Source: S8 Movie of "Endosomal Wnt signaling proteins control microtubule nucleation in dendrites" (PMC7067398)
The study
The authors use dendritic arborization sensory neurons in the body wall of living third-instar Drosophila larvae to ask how microtubule nucleation is organised in dendrites, and test whether Wnt signalling proteins, including the scaffold dishevelled (dsh), play a part in it.

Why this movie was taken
It is one of a set of live movies pairing a microtubule plus-end marker with a tagged protein. The printed label reads "Eb1-GFP dsh-GFP". EB1-GFP marks growing microtubule plus ends, seen as moving comets; dsh-GFP marks dishevelled, which forms puncta. Both are green and share one channel, so they must be told apart by behaviour. Single panel, no injury or drug; confocal, filmed at dendrite branch points according to the methods. The printed clock runs from 0 to 337 s, about one frame per second. The first frame is almost dark. Scale is not stated. Coloured arrows added by the authors may appear. The caption mentions two examples; this file's label matches the dsh-GFP one.

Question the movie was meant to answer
Where do EB1 comets first appear and travel, and do they have any spatial relation to the dsh puncta?

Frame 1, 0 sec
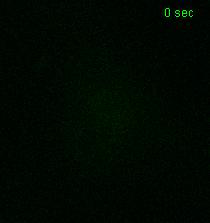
The dendrites of a larval body-wall sensory neuron depend on microtubules, which carry cargo and support the branches, yet the neuron must make new ones far from any centrosome. Known work shows that mature dendrites of these cells hold mostly minus-end-out microtubules, so most plus ends grow toward the cell body, and that γ-tubulin, the nucleator, is enriched at branch points. EB1-GFP binds the fresh cap of a growing plus end and drops off when growth stops, so a comet reports polymerisation. Dishevelled is a Wnt scaffold that self-assembles into puncta, and dsh-GFP should mark spots that stay put or shift without a comet's steady run.

The experiment asks whether comets begin beside those puncta more often than elsewhere. A new comet could mean nucleation, but also regrowth of an existing microtubule, and a comet merely passing a punctum would say nothing about origin. Overexpressed dsh may also form more or larger puncta than the cell normally has.

At 0 s the neuron gives almost no signal. Brightening recovers only a faint diffuse glow in the middle of the field, probably the dendrite, with its texture dominated by compression. No branch, punctum or comet can be identified, so the darkness says nothing about microtubule activity.

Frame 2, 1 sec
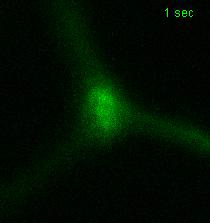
The dendrite's branch point holds far more tagged protein than the three branches leaving it, so whatever gathers EB1-GFP and dsh-GFP here is concentrated where the branches join. Three arms meet in a triangular junction with a bright, elongated mass inside it. That is probably largely dsh-GFP clustered at the branch point, fitting known γ-tubulin enrichment there, but the junction is also wider than the branches, so soluble EB1-GFP in a larger volume must add to the glow. Slightly brighter patches within the mass could be several puncta too close to separate.

The jump from near darkness within a second is a recording effect, since neither protein could accumulate that fast. One arm is brighter toward its far end, which could be a comet, a dsh cluster or simply better focus; a single frame cannot tell. No comet has been seen moving yet, and nothing shows which arm leads to the cell body.

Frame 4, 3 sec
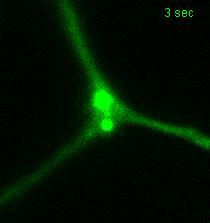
The branch point holds dishevelled in two separate assemblies, a larger one where one branch enters the junction and a smaller one at the opposite edge, between the other two branches. Both keep their places from 2 to 3 s while sharpening, as dsh-GFP puncta would, though a second is too short to rule out slow movement. Their signal is saturated, so a comet starting on or crossing them would be hidden; only one emerging from their edges could be seen.

All three branches sharpen together, so the plane of focus is settling on the dendrite rather than protein gathering. This corrects the earlier reading: the elongated mass was mainly these two puncta blurred together, and some of the junction's apparent width was blur too.

A faint bridge between the puncta could be a small third cluster, overlapping glow or an EB1-GFP comet. The brighter outer stretch of one branch has stayed put and looks wider, so it probably holds more soluble protein. No travelling comet is identifiable yet.

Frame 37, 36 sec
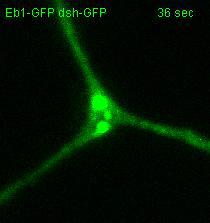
Growing microtubules are running along the dimmer branch toward the junction, and one has now reached a dishevelled assembly. An EB1-GFP spot in that branch steps steadily inward from 24 to 29 s before it is lost. A second, too far ahead to be the same one, is close to the junction at 31 s and meets the smaller of the two large puncta at about 33 s. The short tail on that side of the punctum at 35 to 36 s is therefore most likely this plus end arriving, not new growth leaving. Both run inward, as expected if the dimmer branch lies farther from the cell body and its microtubules are minus-end-out.

Dishevelled itself stays put. The faint bridge seen at 3 s resolves by 8 s into a small punctum between the two large ones and keeps its place through 36 s, so it is dsh-GFP and not a comet. A bright spot in the dimmer branch at 8 s also stands still, from about 4 to 18 s, unlike a comet. Such persistence suggests anchoring, though nothing shows what holds the puncta.

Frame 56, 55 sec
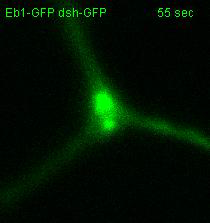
A microtubule plus end passes the smaller large dishevelled punctum and grows on into the brighter, wider branch. The tail on the dimmer-branch side of the punctum shrinks at 37 s, and at 38 s an EB1-GFP streak emerges from the opposite side, becoming long by 39 s. Its leading spot enters the branch by 42 s and keeps moving outward to 55 s, while the puncta stay at the junction.

The streak's path and timing continue those of the plus end that came in from the dimmer branch at 31 to 36 s, at a similar pace. It was most likely one microtubule growing through the junction, so its contact with dishevelled says little about where it began. Saturation hides the crossing for a second or two, so a new start just as the other arrived is not excluded.

Travel from the dimmer branch into the wider one suggests that the wider branch leads toward the cell body, because more than 90% of dendritic microtubules are minus-end-out by two days into larval life [PMC3570434].

By 55 s defocus blurs the branches, leaving the comet faint, but the middle punctum's blurring need not mean dispersal.

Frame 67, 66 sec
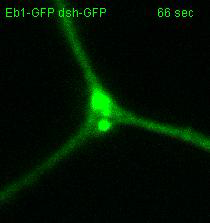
Dishevelled stays at the branch point, but its assemblies are not rigidly locked together. In the sharper views, the smaller large punctum is stretched toward the middle of the group at 57 s. By 64 to 66 s it is compact and round, and a small lobe instead joins the inner edge of the largest punctum, with a dark gap between the two. The middle punctum has probably shifted slightly from one neighbour to the other, as loosely tethered protein clusters might. The lobe lasts for seconds, so a short EB1-GFP comet crossing the gap is unlikely, but puncta lying at different depths could look similar.

The plus end that entered the wider branch is last seen at about 58 s, near where that branch broadens; it may have stopped there or left the focal plane. All three branches refocus by 66 s, yet no new comet can be followed away from the group. Stable dishevelled puncta are therefore not launching plus ends continuously, although faint or saturated-over comets would be missed.

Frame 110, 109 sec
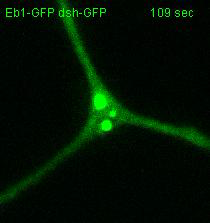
A microtubule plus end grows out of the junction along the branch beside the largest dishevelled punctum, away from the scaffold. An EB1-GFP tip appears on that side of the punctum at 73 s, lengthens into a streak along its flank by 75 to 76 s, separates by 78 s, and runs steadily outward to about 88 s. No comet enters the junction just before, so growth probably began at or near the punctum, though saturation hides the exact place. If the wider branch leads to the cell body, this plus end grows away from it, a minority direction in these dendrites.

Dishevelled's middle assembly meanwhile divides. It lengthens at 72 to 74 s and is two spots from 75 to 79 s. By 98 s only the outer one, nearer the entrance to the wider branch, is left; the inner one lay close to the largest punctum and may have joined it.

At 98 to 100 s a bright particle shoots from the largest punctum along the same branch, three to four times faster than the comet. That is too fast for the microtubule growth seen here and suggests motor-driven cargo, perhaps carrying dishevelled.

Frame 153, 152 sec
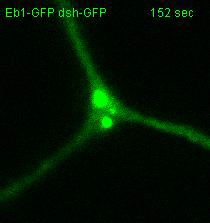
Dishevelled keeps three main assemblies in the same arrangement across these 43 s, while the largest changes shape at its edge and no microtubule can be followed growing from any of them. The middle punctum stays near the entrance to the wider branch. It weakens with the branches at about 122, 129 and 138 s and is distinct again each time, so the dips reflect focus rather than disassembly.

The largest punctum puts out a small knob toward the wider branch at 112 to 115 s, then a lobe toward the middle punctum from about 125 to 134 s. Each is gone again within seconds without any spot running off. Both last too long in one place for a passing EB1-GFP comet, so they are more likely small dsh-GFP clusters touching the large one, or deformation of it.

In the dimmer branch a faint bright spot, visible from about 123 s, creeps toward the junction through 152 s, roughly seven to ten times more slowly than the comets seen so far. It is probably not a growing plus end but a dishevelled cluster or carrier outside the junction.

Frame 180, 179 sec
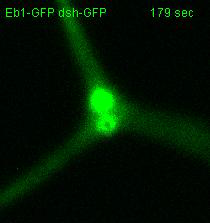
A microtubule plus end grows along the dimmer branch toward the junction, far from the branch-point dishevelled. The EB1-GFP comet first shows at 156 s behind the slow spot already in that branch, overlaps it at 159 to 160 s so that the two make one bright streak, and is ahead of it by 167 to 173 s. It is then lost partway to the junction. The slow spot is left behind in nearly its old place, which separates a growing tip from a lasting cluster or carrier. The comet's inward run matches that of the earlier ones in this branch. Its start cannot be tied to the junction puncta; regrowth of an existing microtubule, or arrival from another depth, would explain it.

Dishevelled keeps its three assemblies through 174 s. The middle punctum is distinct at 156 and 170 s and faint at 161 and 174 s, always in the same place, so it is probably passing in and out of focus. By 179 s the larva's body wall has probably shifted in depth. The wider branch blurs most and the smaller large punctum looks like a ring, an expected defocus pattern and not evidence of a hollow shell or of fusion.

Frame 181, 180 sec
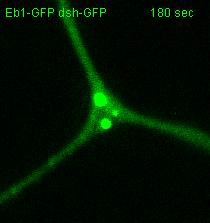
The three dishevelled assemblies are intact and separate at 180 s, with the middle one back at the entrance to the wider branch. The ring and apparent contact between the large puncta vanish within a second as all three branches sharpen, confirming that 179 s showed a depth shift and not a change in the scaffold. Such quick recovery fits a body-wall movement, though a focus correction by the operator would look the same. The two large puncta are round and smooth-edged, as cohesive clusters or condensates would be, but saturation and resolution limits could also round them.

The wider branch is narrow near the junction and broadens only farther out, where it still looks softer. Some of the width I earlier put down to extra soluble protein may therefore be that stretch lying at another depth.

The dimmer branch still holds the slow spot that the comet overtook, barely moved, which again argues that it is a lasting cluster or carrier. A fainter spot lies farther out and cannot be judged from one sharp frame. The comet itself is no longer visible, and none is seen leaving the puncta.

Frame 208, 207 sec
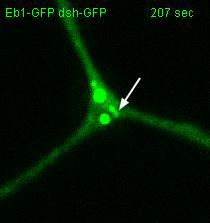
A plus end may be starting to grow from the middle dishevelled punctum, the best candidate yet for growth beginning at this scaffold. The punctum is compact whenever it is in focus from 189 s, including at 206 s, and at 207 s a short, dimmer extension projects from its side toward the entrance of the wider branch. The authors' arrows mark first the punctum and then this extension, so they probably read it as an emerging EB1-GFP comet. No comet can be seen coming in along any branch beforehand. Because this punctum is less saturated than its neighbours, the origin is easier to judge. Still, regrowth of an existing microtubule or a deformed punctum remains possible; onward movement along the branch would favour a comet.

A small spot also appears at 194 s in the branch beside the largest punctum, as focus returns after that punctum had looked elongated toward it at 190 to 193 s. It may have budded from the punctum, or simply come into focus. It then drifts back, more than halving its gap by 207 s. This slow, inward movement suits a dsh-GFP fragment better than a running comet.

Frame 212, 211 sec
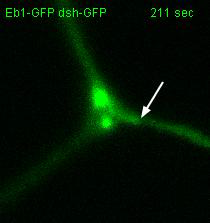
A microtubule plus end grows away from the middle dishevelled punctum and into the wider branch, supplying the onward movement that was missing at 207 s. The extension becomes a distinct EB1-GFP spot just beyond the punctum at 208 s, is separated by a gap at 209 s, and reaches the branch entrance by 210 s. The punctum stays behind, so a merely deformed or drifting dsh-GFP cluster is now unlikely.

This is the movie's strongest case for growth starting at dishevelled, since no comet was seen approaching the punctum. Such growth would fit dishevelled helping to place nucleators here, but regrowth of an existing microtubule held there would look the same. The direction matches the 39 to 52 s comet, modestly supporting the idea that this branch leads toward the cell body. The streak reaching back to the punctum at 210 s could be a longer comet tail or a second, following comet.

At 211 s defocus hides the middle punctum, but the comet's faint tip is still advancing.

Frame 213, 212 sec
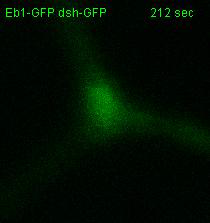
The whole branch point has probably moved out of the focal plane as the living larva's body wall shifted, so this second tells us nothing new about microtubule growth or dishevelled. The large puncta blur into one dim mass while all three branches fade and widen together. Dispersing dsh-GFP would not also dim the soluble protein in the branches, and the puncta came back unchanged from the blurs at 179 and 184 s, so they are most likely intact.

The EB1-GFP comet in the wider branch can no longer be seen. Its plus end may still be growing, or may have paused or begun to shrink; the blur would hide all three. Its visible run from the middle punctum therefore covers only about 208 to 211 s. That is enough to show outward movement, but too short to judge how long growth lasts. If focus returns soon, a spot farther along this branch could be the same comet, though the gap would weaken that link.

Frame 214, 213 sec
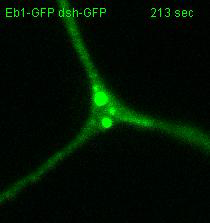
The plus end that left the middle dishevelled punctum is probably still growing along the wider branch. As focus returns, an elongated EB1-GFP streak lies past the branch entrance, farther out than the comet seen at 210 to 211 s, with a dimmer stretch between it and the punctum. Its outer end is brightest and it fades back toward the junction, as expected when EB1 binds the newest lattice and is lost from older lattice behind. This extends the likely run to about 208 to 213 s, although the blurred second breaks the track. The streak is long, so a second, following comet or a better-focused length of branch could contribute.

The middle punctum remains in place after the comet's departure, so it is a lasting dishevelled assembly from which growth may have started, not the comet itself. Both large puncta are also intact, confirming that 212 s was a focus shift. The small spot beside the largest punctum persists too, again more like dsh-GFP than a running comet.

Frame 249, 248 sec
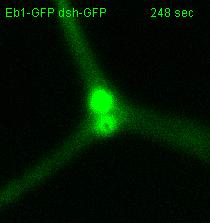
A second microtubule plus end starts growing beside the middle dishevelled punctum and follows the first into the wider branch. The first EB1-GFP comet runs on to about 217 s and fades by 219 s near where that branch broadens. At 231 s the gap between the punctum and the branch entrance is empty; at 232 s a bright spot stands in it, just beyond the punctum, and it then runs outward to about 243 s. No comet approaches, and the middle punctum keeps its place. Two starts beside one punctum within 25 s would suit a site that nucleates repeatedly. A microtubule that shrank back after the first run and regrew would look the same, and the spot was already clear of the punctum when first seen, so contact is not shown.

Dishevelled's small outlying fragment meanwhile joins the largest assembly. It closes its gap from 213 s, touches by 217 s and is not separate afterwards; the punctum is stretched at 219 s and rounder by 230 s. Fusion and rounding would suit a cohesive, perhaps liquid-like scaffold, but saturation could hide two puncta that merely touch. At 248 s the blur and ring recur, as in the depth shift at 179 s.

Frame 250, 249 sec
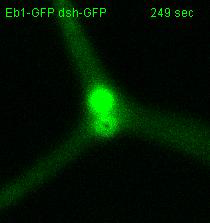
The branch point is still moving out of the focal plane, probably as the larva's body wall shifts, and neither dishevelled nor the microtubules visibly change their behaviour. From 248 to 249 s all three branches widen and dim together, while the smaller large punctum spreads into a fainter ring. Dispersal of dsh-GFP would not also blur the soluble protein in the branches.

The largest punctum remains saturated and only its edge softens, so it either holds more dishevelled or lies nearer the focal plane than its neighbour. The bright bridge now joining the two is most likely overlapping blur rather than fusion. The ring again accompanies defocus, arguing against a hollow dishevelled shell, although saturation in sharp views could hide a dimmer core.

The middle punctum is lost in the haze. The EB1-GFP comet that started beside it at 232 s had already faded far along the wider branch before this blur, so nothing here tells whether its microtubule stopped, shrank or grew on.

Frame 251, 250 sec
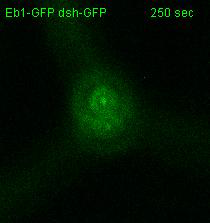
The branch point has now gone farther out of focus than at any earlier blur, probably because the larva's body wall is still moving, and the dendrite itself shows no sign of changing. Within one second the three branches almost vanish and both large dishevelled puncta spread into a dim halo. Scaffold disassembly or bleaching would not also blur the soluble protein in the branches.

The largest punctum, solid at 249 s, now shows a faint ring around a central spot, and a weaker patch remains where its smaller neighbour sat. Two centres argue against the pair having fused. The largest punctum takes on the ring pattern just after its neighbour did, as if the two sit at slightly different depths, although greater brightness could also have masked its ring at 249 s.

The middle punctum and any EB1-GFP comets cannot be seen, so growth starting or stopping now would go undetected.

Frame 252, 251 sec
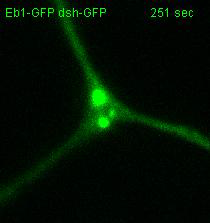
The dishevelled assemblies have come through the deepest blur intact: at 251 s the two large puncta are again compact and separate, and the middle one sits between them near the entrance to the wider branch. The scaffold could not plausibly have dispersed and rebuilt the same arrangement in one second, so 248 to 250 s was a depth shift, with neither fusion of the large puncta nor a hollow shell. Both now look equally sharp, which weakens my suggestion at 250 s that they lie at different depths, although saturation could mask a small offset.

No separate spot has reappeared beside the largest punctum, consistent with its fragment having joined it by 219 s.

The middle punctum is slightly elongated, with a dim extension toward its smaller large neighbour. That could be its own shape or a short EB1-GFP comet, and one sharp frame cannot say. The comet that ran along the wider branch from 232 s does not reappear, so its microtubule has stopped growing, left the focal plane or passed out of view.

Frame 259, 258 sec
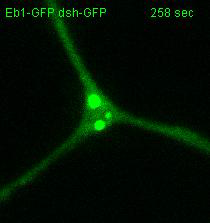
Dishevelled's three assemblies ride out another brief depth shift as one unit, and no microtubule can be followed growing from them. The junction blurs deeply at 253 s, yet the puncta are separate again at 254 s and sharp by 256 s. By 258 s puncta and branches have also shifted sideways together, with the puncta's spacing nearly unchanged, as expected if the body wall carries the dendrite and the scaffold stays anchored inside it.

The middle punctum is compact at 256 s, elongated at 257 s and compact again at 258 s, with only a slight bulge toward the wider branch. The dim extension seen at 251 s has not persisted. EB1-GFP at a plus end beginning to grow could cause such changes, but so could noise or small movements of dsh-GFP; a spot advancing into the branch would favour growth.

The dimmer branch now looks sharper and brighter along its length, so its earlier dimness was partly a matter of depth and not simply less protein.

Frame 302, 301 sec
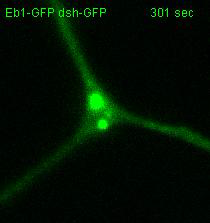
Dishevelled keeps its three assemblies at the branch point through 301 s, and the scaffold does not visibly launch a plus end that can be followed. The middle punctum weakens briefly several times, near 275 and 284 s and again at 301 s, and between these returns in the same place. That fits a small, anchored dsh-GFP cluster near the edge of focus. Its bulge at 258 s leads to no spot advancing into the wider branch, so growth there is unsupported.

At 301 s the largest punctum and the dimmer branch soften, while its smaller large neighbour and the wider branch stay sharp. The junction therefore probably spans several depths, which revives my idea at 250 s that the large puncta are offset, and the largest punctum's broader outline need not mean added protein.

The branch beside the largest punctum carries a faint spot that stands still from 272 to 276 s and then moves outward until about 292 s, at roughly a third of the pace of the comet that used this branch earlier. At 294 to 298 s a spot lies nearer the junction again. Pausing, slow travel and a possible reversal suit a transported particle, perhaps bearing dishevelled, better than a growing plus end.

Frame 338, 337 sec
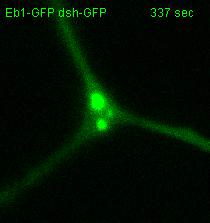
Dishevelled ends the movie as it began, in three separate assemblies at the branch point, and no plus end can be followed growing from them in these last 36 s. The middle punctum is distinct at 307 and 325 s, when the branches are sharp, nearly lost at 331 s as they soften, and faintly back by 337 s. That again fits an anchored dsh-GFP cluster passing through focus.

The largest punctum is oval along its branch from 319 s, instead of round. A slow change in cluster shape or tilt is possible; a comet should have run on, and none does. Faint specks beside the middle punctum at 307 and 325 s lead nowhere.

Across 337 s, dishevelled persists while growth is intermittent. Three runs began at or beside the puncta with no comet seen arriving: at 73 s from the largest, at 207 s from the middle one, and at 232 s just beyond it. The 207 s start is the clearest. The comet of 38 to 55 s most likely only passed, and others ran inward along the dimmer branch. Local nucleation fits, but regrowth is not excluded, and so few events cannot show that dishevelled causes it or that comets start there preferentially.

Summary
A dendrite needs microtubules made far from any centrosome. In other work on these neurons, γ-tubulin and new microtubule starts concentrate at branch points, and dishevelled is needed to keep γ-tubulin there [PMC11703082]. Here the branch point holds a lasting store of dishevelled: two large puncta, separate by 3 s, and a small middle one resolved by 8 s, all present at 337 s. They exchange small pieces but stay at the junction, so they are probably tethered there. Microtubule growth is intermittent. Plus ends run inward along the dimmer branch at 24 to 29 s and 156 to 173 s. Another arrives from that branch at 31 to 36 s, passes the smaller large punctum and runs into the wider branch at 38 to 58 s. Three more begin at or beside puncta: one leaves the largest along its own branch at 73 to 88 s, one leaves the middle punctum into the wider branch at 207 to about 217 s, and one follows it from just beyond that punctum at 232 to 243 s. Depth shifts, deepest around 248 to 250 s, blur everything together, and the same arrangement returns.

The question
The movie answers partly. Three comets first appear at or next to dishevelled with no comet seen approaching. The clearest is at 207 s: the middle punctum is compact at 206 s, gains an extension, and a spot moves off while the punctum stays. The 73 s start is partly hidden by the saturated largest punctum, and the 232 s spot is already clear of the middle one when first seen. Growth therefore probably begins at or very near these puncta, which fits local nucleation, but regrowth of an existing microtubule would look the same. Other comets argue for care: one most likely only passed a punctum, and two ran in the dimmer branch away from the junction puncta. Most runs go from the dimmer branch toward the junction or from there into the wider branch, suggesting that the cell body lies that way; the 73 s comet would then grow away from it. A few events at one junction cannot establish preference or cause.

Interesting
First, two runs start beside the middle punctum within 25 s and enter the same branch. It may nucleate repeatedly, or one microtubule may have shrunk back and regrown. Confidence is high for two runs, low for either cause. Labelling the whole microtubule as well as its plus end, with dishevelled and γ-tubulin in other colours, would tell them apart.

Second, the dishevelled pool looks dynamic. The middle punctum divides at 72 to 75 s, a fragment beside the largest drifts in from 194 s and joins by 219 s, and at 98 to 100 s a particle leaves along a branch three to four times faster than a comet. Some puncta may be membrane carriers: in these neurons a subset of Wnt-protein puncta sits on Rab5 endosomes and another on clathrin [PMC11703082]. Confidence is moderate for division and joining, low for carriers. A two-colour endosome marker and photobleaching recovery would test it.

Third, the assemblies keep their places for over five minutes, suggesting an anchor. Loss of clathrin reduces dishevelled at branch points [PMC11703082], so stationary endocytic sites are one candidate. Confidence is high for persistence, low for mechanism. Tracking puncta after disrupting clathrin, microtubules or actin would test it; endogenously tagged dishevelled would check for overexpression effects.

